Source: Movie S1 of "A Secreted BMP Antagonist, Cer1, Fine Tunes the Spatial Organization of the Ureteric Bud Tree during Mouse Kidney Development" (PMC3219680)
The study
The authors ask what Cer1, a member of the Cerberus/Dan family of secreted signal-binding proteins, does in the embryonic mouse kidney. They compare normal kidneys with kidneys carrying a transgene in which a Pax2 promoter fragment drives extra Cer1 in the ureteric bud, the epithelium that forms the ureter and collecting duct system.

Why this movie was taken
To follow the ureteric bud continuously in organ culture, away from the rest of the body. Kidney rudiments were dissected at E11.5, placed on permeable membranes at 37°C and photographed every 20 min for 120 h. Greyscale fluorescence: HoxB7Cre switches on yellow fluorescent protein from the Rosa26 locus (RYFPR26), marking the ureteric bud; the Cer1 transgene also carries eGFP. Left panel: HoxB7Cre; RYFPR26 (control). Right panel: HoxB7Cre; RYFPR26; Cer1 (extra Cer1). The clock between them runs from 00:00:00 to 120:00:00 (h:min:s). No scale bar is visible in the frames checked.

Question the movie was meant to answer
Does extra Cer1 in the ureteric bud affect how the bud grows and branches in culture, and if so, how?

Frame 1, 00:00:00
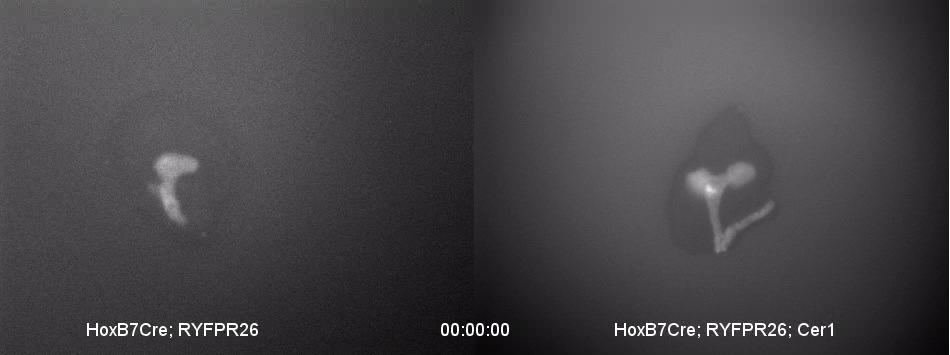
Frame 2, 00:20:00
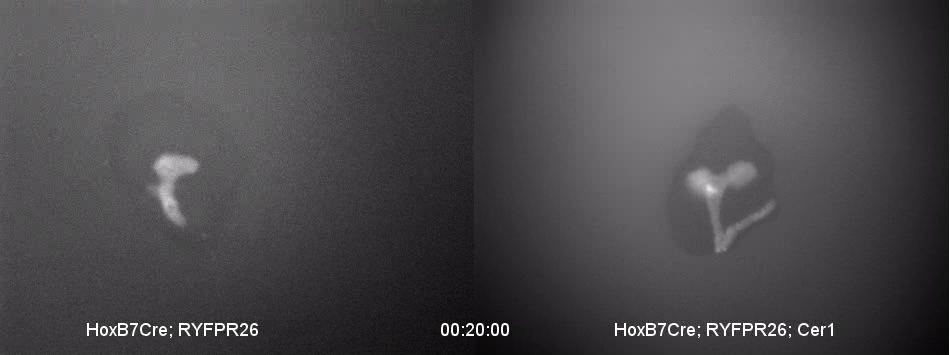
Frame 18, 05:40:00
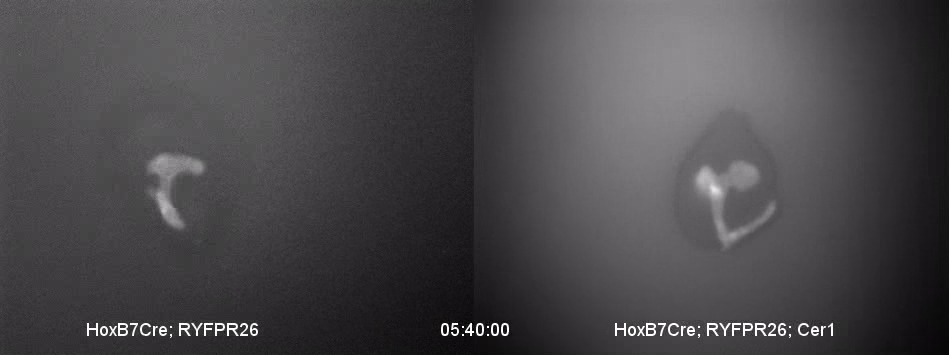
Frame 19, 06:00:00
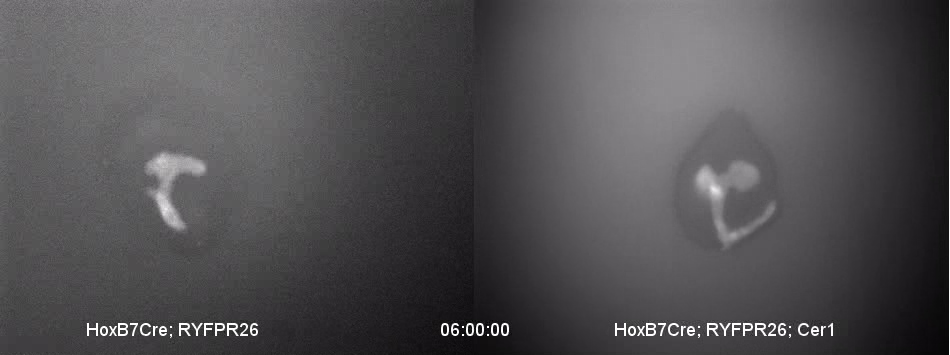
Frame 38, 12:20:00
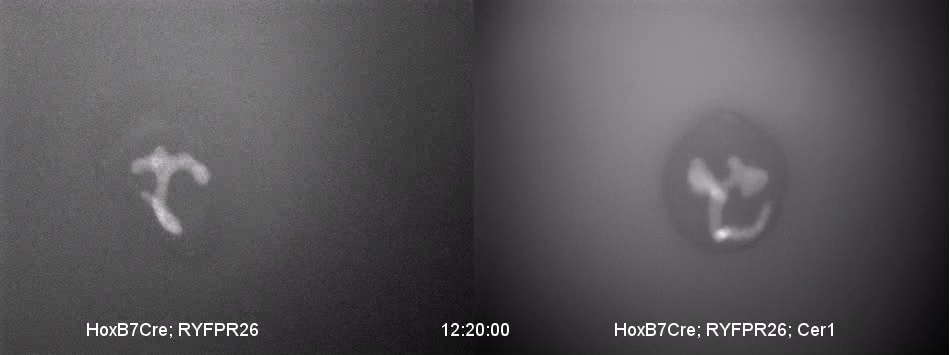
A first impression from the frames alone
Both basal tubes, stalk and folded-back duct, elongate strongly in the control but little with extra Cer1. Seen: both rudiments end up with a similar layout, a stalk and a second labelled tube meeting at a far end and overlapping nearer the fork. In the control both limbs lengthen into a long arc. The Cer1 base stays a short ring until about 103 h, although its crown keeps branching. The notes measure this as reduced stalk elongation; the extra point is that the duct limb also appears to stay short. Established: reduced Bmp4 can impair stalk elongation, and Cerberus-family proteins can bind BMPs. Inference: extra Cer1 may limit elongation of non-branching tube generally, or the two limbs may be mechanically coupled so that one restrains the other. A difference in dissection or in the length of retained duct could also explain it.

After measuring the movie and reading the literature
Stalk is shorter; duct's end gets hidden
In the single filmed pair of kidneys the stalk is about half as long with extra Cer1, but the second tube beside it is equally long in both at 65 hours, and it looks short afterwards because its far end slips out of sight under the branches.

What cannot be tested comes first: there is one kidney per genotype, no depth, and unequal retained duct. No cause can be shown here.

The claim is that both basal tubes, the ureteric stalk and the duct beside it, lengthen strongly in the control and little with extra Cer1. I traced each limb separately.

The stalk part holds in this 1 of 1 pair. The control stalk goes from 59 to 202 px by 99 h, the Cer1 stalk from 62 to 100 px by 101 h. Most of the gap appears early: the projected Cer1 stalk falls to 39 px in the first 12 h as the rudiment rounds up on the membrane. From 12.3 h on the two stalks grow by the same factor, 2.58 and 2.54, though from 20 h it is 2.19 against 1.91. Orientation, flattening and the cut of the dissection are the likeliest source, but real early shortening is not excluded.

The duct part is not confirmed. The Cer1 duct starts longer, 73 against 49 px, and at 65 h the two are alike, 102±4 against 108±6 px. Against this reading, its proportional growth is lower from every start frame, for example 1.39 against 2.18 from 0 h and 1.17 against 1.30 from 34 h. The control start may be underestimated because that duct lies folded on the stalk. After 65 h no fair comparison exists: the Cer1 free end, plain at 55.7-60.3 h, merges with the first right branch and is lost by about 70 h. The remaining short limb of the ring is only the visible part. The control limbs also share a tail that grows from 25 to 61 px; without it the control duct is 82-104 px from 65 to 120 h, but early brightness suggests two overlapped tubes, so removing it is not settled.

In the paper's other cultures, by eye, the Cer1 stalk is somewhat shorter at most in Figure 2, and in Figure 5B one Cer1 kidney has a stalk about as long as wild type and a longer duct. For a short base speak Movie S2 (cut ureters) and Figure S5; Figure 3C shows a long Cer1 ureter. Figure S4 prints this pair without comment on the base, and Figure S3 leaves the trunk out.

Short trunks with excess GDNF are known (PMC6438985), so a stalk effect would be a new instance of a known kind at most. A general limit on non-branching tube is not supported.

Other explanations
1. Extra Cer1 limits elongation of non-branching tube generally (first reader), about 0.1. For: short stalk, lower proportional duct growth to 65 h; Cer1 binds Bmp4 in the paper. Against: equal duct length at 65 h; 1 Cer1 culture in Fig. 5B with long duct and stalk.
2. Extra Cer1 shortens the stalk only, by less BMP and/or more GDNF, about 0.25. For: two-fold gap here; excess Gdnf shortens trunks (PMC6438985); Movie S2; first branch points nearer the centre (Fig. S5). Against: near-equal fold growth after 12.3 h; still cultures in Figs 2 and 5; the Fig. 4 legend speaks of Gdnf/Wnt11 reductions where the text says increases.
3. Mechanical coupling of the limbs, about 0.05: they overlie each other, but nothing tests it.
4. Node retraction (PMC4299504), about 0.03: reported after about 5 days; the drop here is within 12 h.
5. Unequal magnification, about 0.02: crown spans similar.

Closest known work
Nearest, opened: PMC6438985. Excess endogenous GDNF gives enlarged tips and short ureteric trunks (E12.0: 446 vs 1135 µm, n = 5 each; E18.5 ureter 57% of normal), with time-lapse. Same: short trunk beside a well-branched crown. Differs: GDNF mutants, replicated; not Cer1. Left as new: at most one unreplicated Cer1 case.
PMC5567910 (opened): BMP4 acts below SHH-FOXF1 in ureter growth; not Cer1, no duct limb.
PMC3317656 (opened): loss of the BMP antagonist Fstl1 gives ureter defects; cites Miyazaki 2000 on BMP4 and elongation of the mouse ureter.
PMC289178 (tried as Miyazaki 2000): not available, so known only by citation.
PMC4299504 (opened): node retraction shortens inner stalks, later.
PMC3219680: source paper.

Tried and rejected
Threshold segmentation of crown and base failed on the uneven background; only rough spans from a check are used. Width-integrated intensity gave unstable baselines and was replaced by spot brightness. Retraction of the Cer1 duct: visible length is 97-102 px from 51 to 65 h and then its end merges with a branch, so occlusion is favoured, but retraction while hidden is not excluded. Removing the control tail from the duct is not settled by its brightness. Figure stalk lengths were judged by eye only. Cer1 frames after 103 h and the dark frame 289 were not used.

